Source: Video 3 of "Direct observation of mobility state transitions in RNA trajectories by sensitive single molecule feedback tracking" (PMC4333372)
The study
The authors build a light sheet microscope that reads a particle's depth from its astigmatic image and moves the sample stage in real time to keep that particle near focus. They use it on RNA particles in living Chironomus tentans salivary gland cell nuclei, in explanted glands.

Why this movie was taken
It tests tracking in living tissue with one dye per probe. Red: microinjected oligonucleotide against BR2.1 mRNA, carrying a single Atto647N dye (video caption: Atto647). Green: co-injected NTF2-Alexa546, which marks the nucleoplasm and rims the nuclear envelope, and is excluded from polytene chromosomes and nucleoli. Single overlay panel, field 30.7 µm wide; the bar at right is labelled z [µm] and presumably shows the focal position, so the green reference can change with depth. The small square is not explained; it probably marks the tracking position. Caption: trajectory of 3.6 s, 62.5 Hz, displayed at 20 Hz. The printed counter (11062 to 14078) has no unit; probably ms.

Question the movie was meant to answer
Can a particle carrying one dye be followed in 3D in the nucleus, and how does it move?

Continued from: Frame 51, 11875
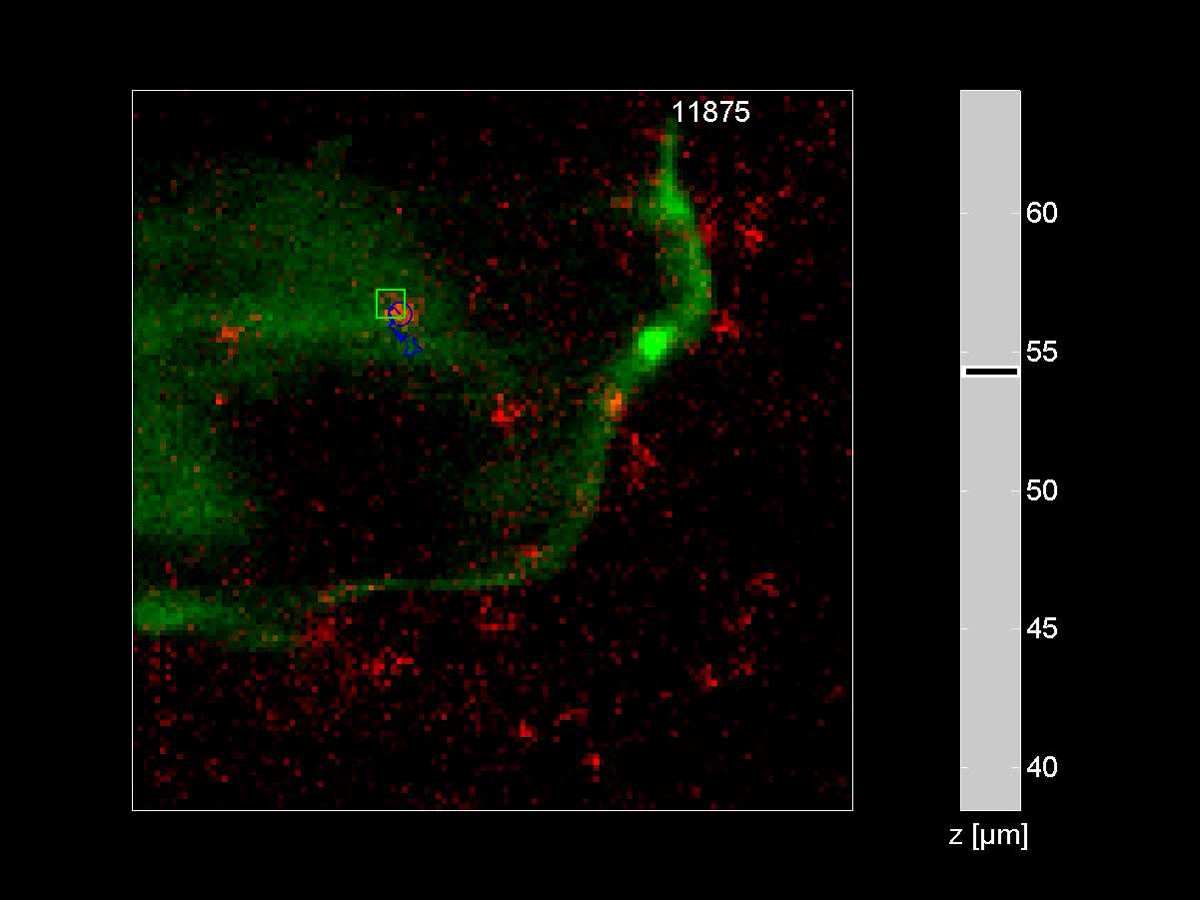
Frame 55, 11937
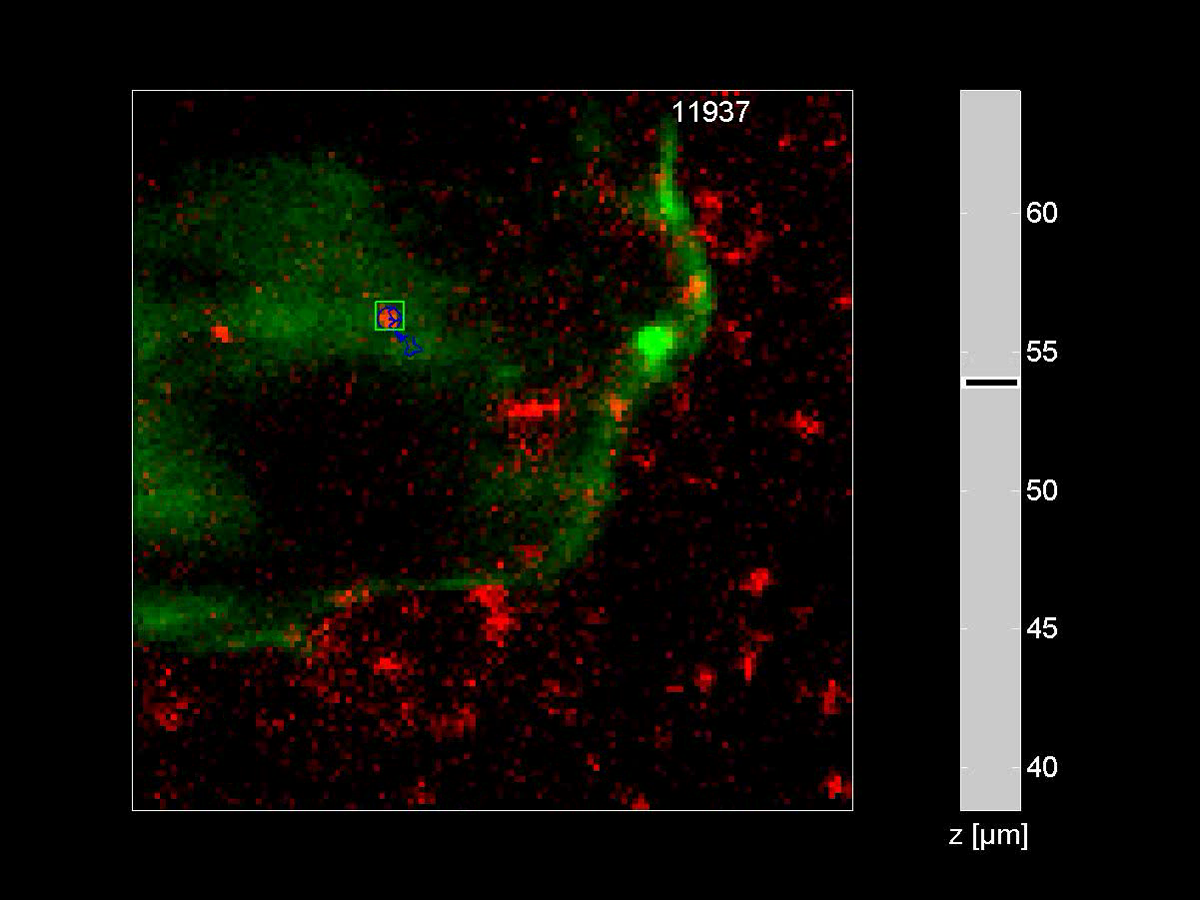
The tracked particle, probably a BR2.1 mRNP, keeps wandering within the NTF2-filled channel and is back near focus. It first steps slightly back and then outward, ending about 0.7 µm farther from the envelope in 62 ms, somewhat more than the 0.5 µm typical of free diffusion near 1 µm²/s but ordinary for one draw. There is no sign of a new hold. Its diffuse signal condenses into a compact, stronger spot centred in the square, which supports my reading of the earlier weakness as defocus. Focus stays near 54.3 µm, then falls to about 53.9.

Many probe spots in the cytoplasm brighten before that drop, an image or two after the preceding rise in focus, so the section probably lagged behind the indicated focus. The probe signal just outside the envelope strengthens largely in place, with no particle seen crossing, and so gives no evidence of export. Just inside the envelope, the cluster brightens, appears as two parts and then as a bar. Two neighbouring mRNPs, astigmatic stretching or motion during exposure could each explain this. The spot docked or trapped on the envelope persists.

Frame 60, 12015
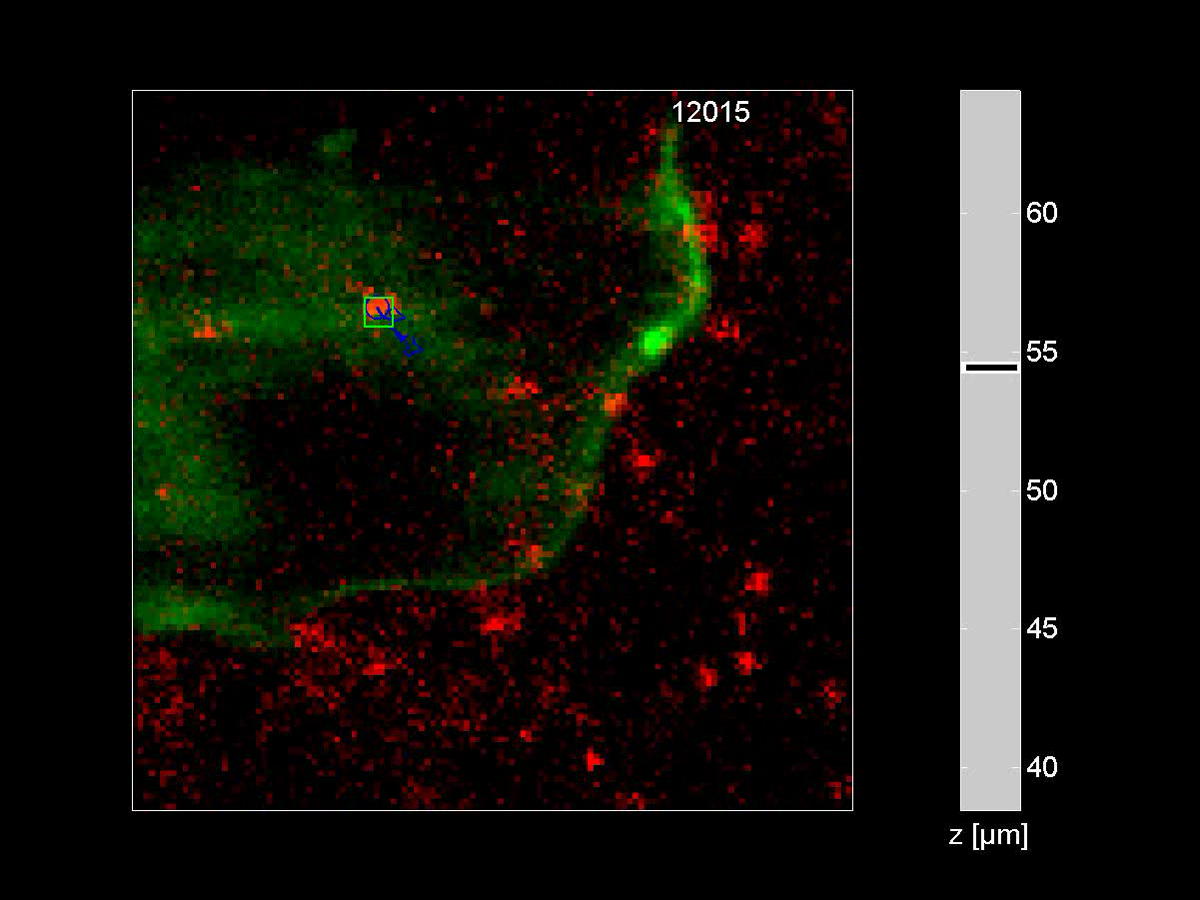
The tracked particle, probably a BR2.1 mRNP, keeps wandering in the NTF2-filled channel, ending 0.5-0.6 µm farther from the envelope. That is about what free diffusion near 1 µm²/s gives in 78 ms (if the counter is in ms). It steps sideways early and late, with a lull of roughly 50 ms between, but two of the views in that lull share one clock reading, so it is no evidence of a hold. Its spot stays compact and bright as focus falls slightly to 53.6 µm and returns to about 54.4 µm, so it probably rose at the end.

As focus rises, the NTF2-rich body shrinks and the envelope sharpens, as expected for a new section through the fold. Just inside the envelope, the bar becomes compact spots at the lower focus and then a fainter, drawn-out signal, which favours astigmatic stretching, though its length suggests more than one source. The envelope spot stays put, again fitting pore docking or trapping, and no spot visibly crosses.

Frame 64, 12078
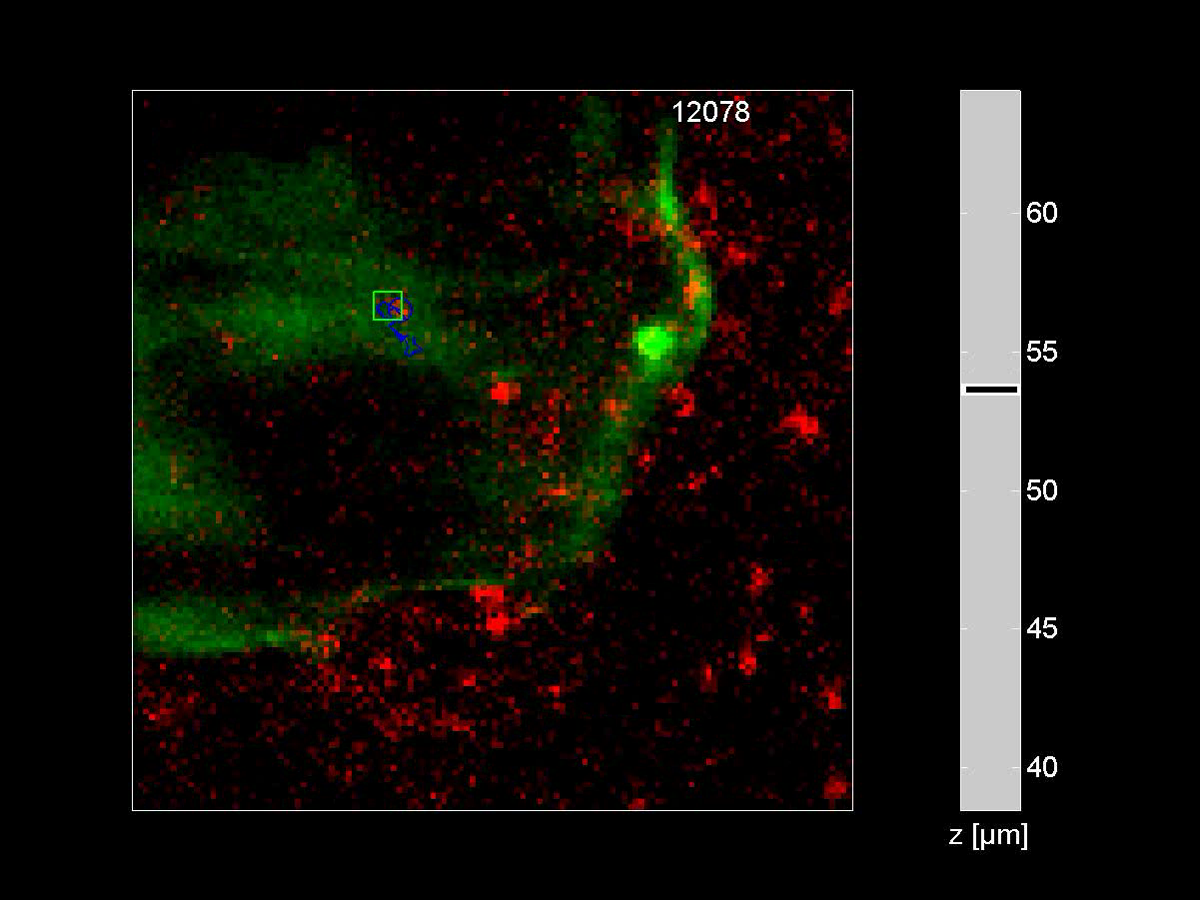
The tracked particle, probably a BR2.1 mRNP, has turned back within the NTF2-filled channel, moving about 0.9-1 µm toward the envelope in 63 ms (if the counter is in ms). It goes in successive steps of roughly 0.3-0.4 µm, erasing its last outward excursion. This is about twice the typical distance at 1 µm²/s, but a reversal suits a random walk better than directed export, and the envelope is still several micrometres away. Its spot fades steadily and is barely above background at the end, so the last position is the least certain. Focus rises to about 54.7 µm and then falls to 53.7, so it may be leaving focus; dye blinking or bleaching is also possible.

As focus falls, the NTF2-rich body enlarges and the envelope below it broadens, again as in a deeper section. A second probe spot appears on the envelope, and another joins the probe spot just outside its lower edge. They emerge with refocusing, so pore docking or export is not shown.

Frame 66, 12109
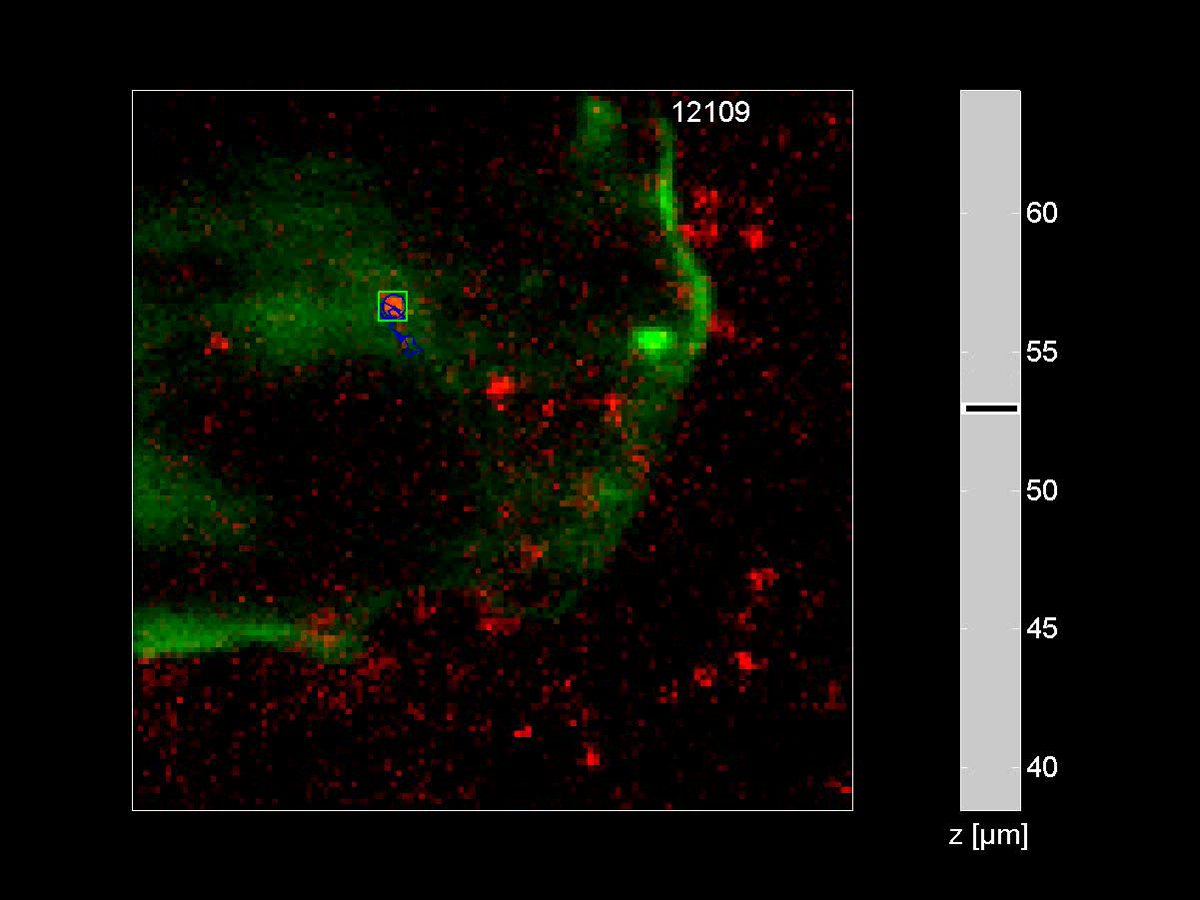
The tracked particle, probably a BR2.1 mRNP, is still in the NTF2-filled channel and has probably moved deeper. Its spot recovers from near background to compact and bright as focus falls from about 53.7 to 53.0 µm, so the earlier fading was mainly defocus, not permanent bleaching; blinking remains possible. Sideways it ends only about 0.3 µm away, ordinary for diffusion near 1 µm²/s over 31 ms (if the counter is in ms). The 0.7 µm focus change is large for one axis, so the stage was probably partly catching up.

The NTF2-rich body now flattens and shrinks despite the deeper focus, suggesting a compact body or short fold rather than, as I proposed, a fold continuing in depth. The probe spot on the envelope fades nearly in place, while another at the inner face brightens and then weakens. Leaving the section, bleaching or probe release could explain these changes; no crossing is visible.

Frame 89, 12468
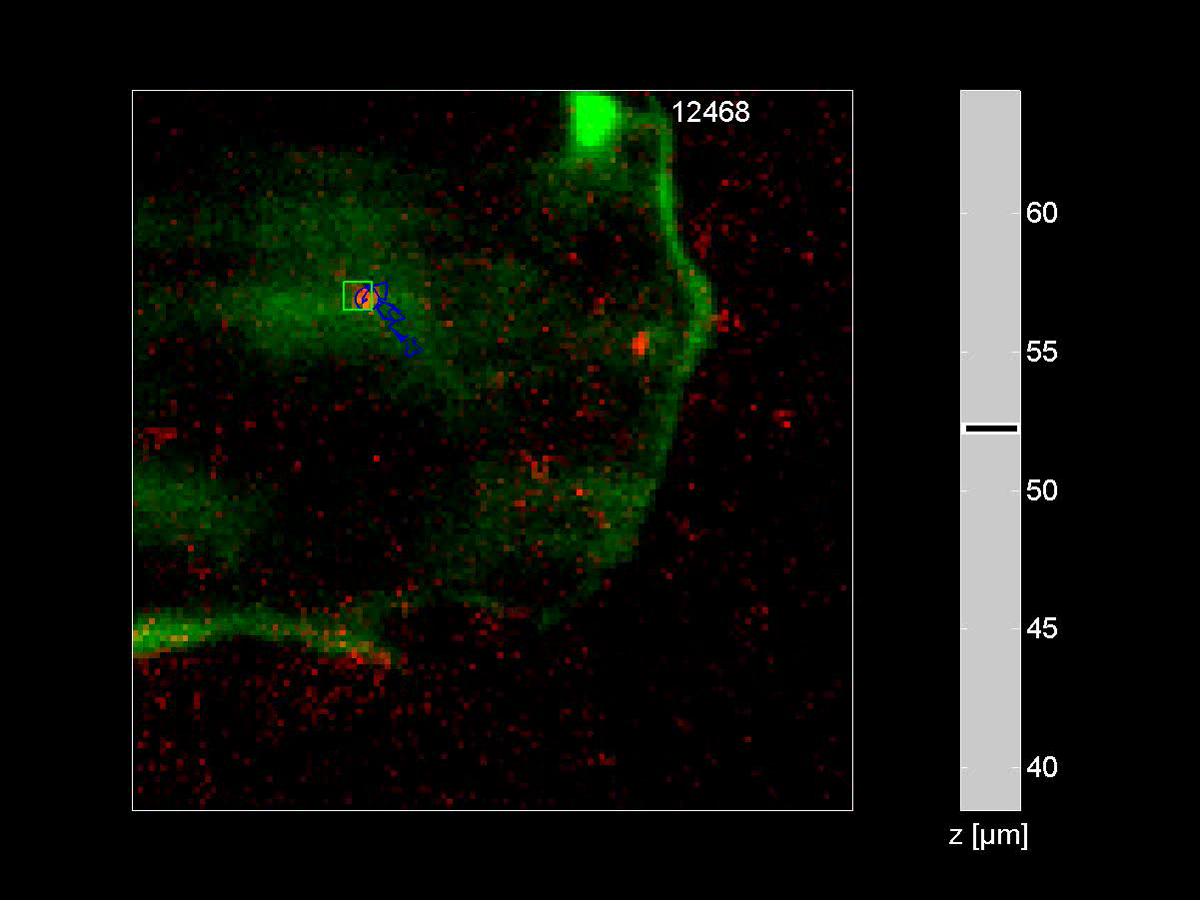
The tracked particle, probably a BR2.1 mRNP, keeps diffusing through the NTF2-filled channel, ending about 1.3 µm farther from the envelope after 359 ms. Free diffusion near 1 µm²/s typically gives 1.2 µm. It covers roughly 0.3-0.8 µm every 60 ms or so, turning back briefly once, so neither directed export nor a hold is evident. Its spot stays compact while focus mostly remains within 52.5-53.2 µm, apart from one brief peak near 53.3, and ends at about 52.2. These swings are smaller than the earlier ones.

With that last drop, the NTF2-rich body beside the envelope disappears and another at the adjoining fold brightens, supporting a compact body rather than a deep fold. A probe spot flickers at the vanished body's inner side, then appears strongly about 0.5 µm closer to the envelope. This could be one mRNP moving or a second entering the section; it does not cross. Most cytoplasmic probe spots fade, some recovering briefly, so refocusing probably contributes alongside possible bleaching.

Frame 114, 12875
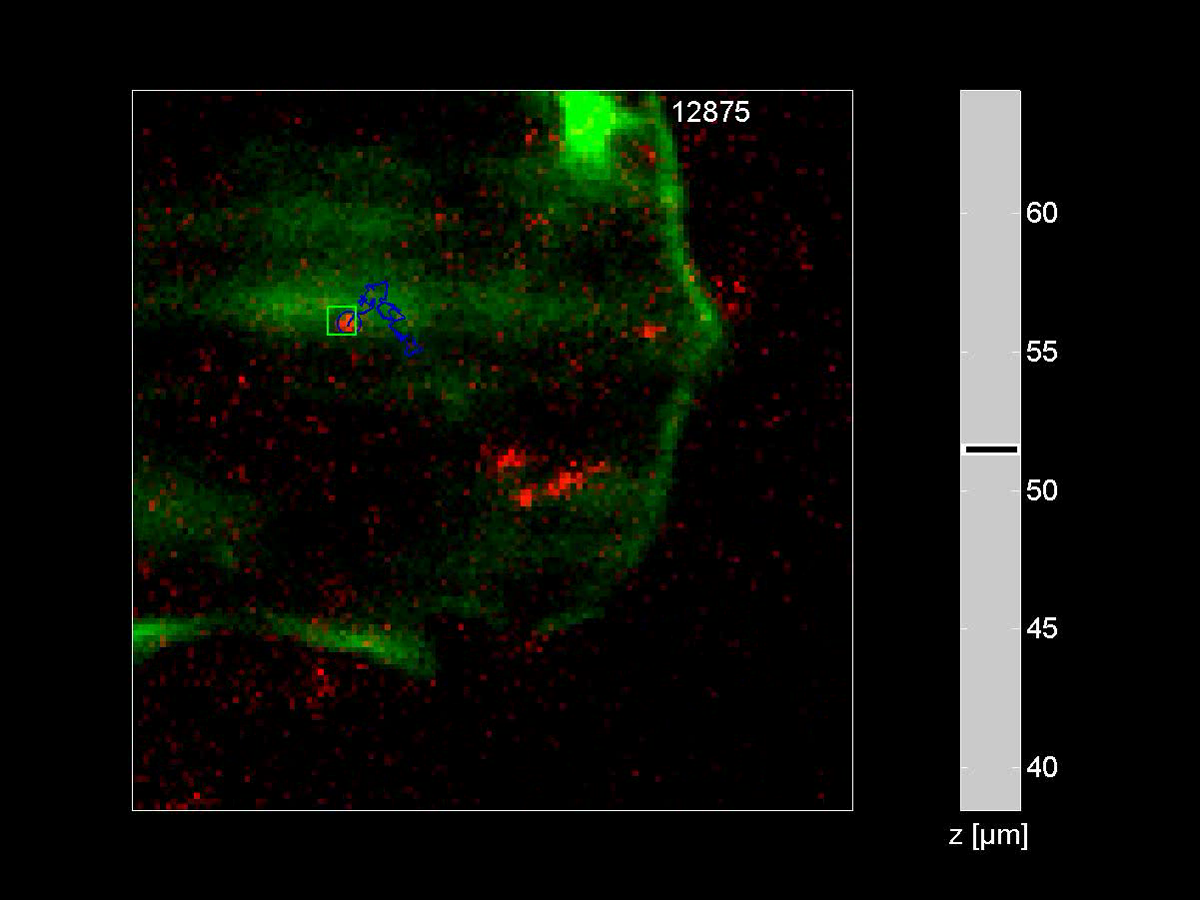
The tracked particle, probably a BR2.1 mRNP, first lingers in the NTF2-filled channel and then moves on. For about 200 ms it stays within roughly 0.5 µm sideways, then covers over 1.3 µm in a similar time, keeping to the channel and moving farther from the envelope. The overall distance matches free diffusion near 1 µm²/s, so this pause alone does not show binding. Its spot nearly vanishes at 12703 and is back in the next image, a blink or brief defocus that the feedback survives. Focus falls from about 52.2 to 51.4 µm, so the particle has probably descended.

The NTF2-rich body by the envelope reappears whenever focus returns to about 52.6 µm, as a stored reference must, so its return only maps the body's fixed depth. The live probe spot beside it persists, shifting under 1 µm, which suggests confinement near the inner face rather than export.

Lower in the nucleoplasm, diffuse probe signal resolves into several spots, which merge into brighter, elongated patches while focus is nearly steady. Several mRNPs moving into section or clustered nascent transcripts could explain this, as could stage lag.

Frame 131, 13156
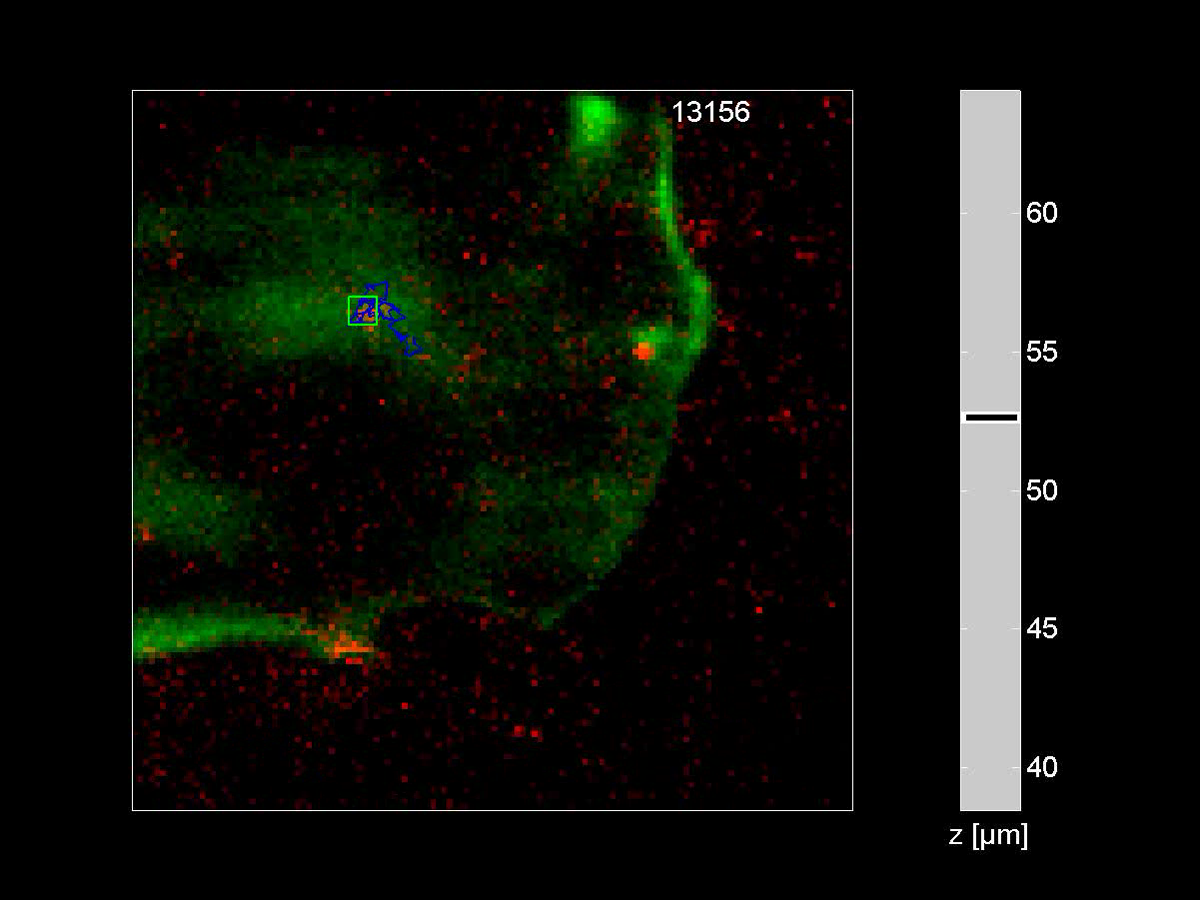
The tracked particle, probably a BR2.1 mRNP, turns back through the NTF2-filled channel and then almost stops. It ends about 1 µm closer to the envelope after 281 ms, but nearly half of that comes in a single step of about 0.5 µm at the start. For the next 125 ms it stays within about 0.12 µm of one place in seven successive images, where free diffusion near 1 µm²/s would typically carry it 0.7 µm. It then shifts about 0.4-0.5 µm and is nearly still again for the last 60 ms. This is slower than the earlier wandering and suggests brief binding or caging; about 10% of Balbiani ring mRNP steps in these nuclei belong to a fraction near 0.08 µm²/s (PMC2909143). Focus stays at 51.2-51.8 µm, then rises to 52.6 in the last 110 ms while the particle moves little sideways; the weaker final spot suggests the stage or its depth reading is imperfect.

The probe spot by the envelope fades, then reappears close to the depth and place of the NTF2-rich body, so retention there is possible but its identity is uncertain.

Lower in the nucleoplasm, the elongated probe patch becomes a changing cluster and two longer-lasting spots, suggesting mobile and held material together. All vanish as focus rises. A probe patch appears on the lower envelope by 13125. It was weaker or absent when focus stood at this depth before, so probe may have newly docked or become trapped there; no crossing is seen.

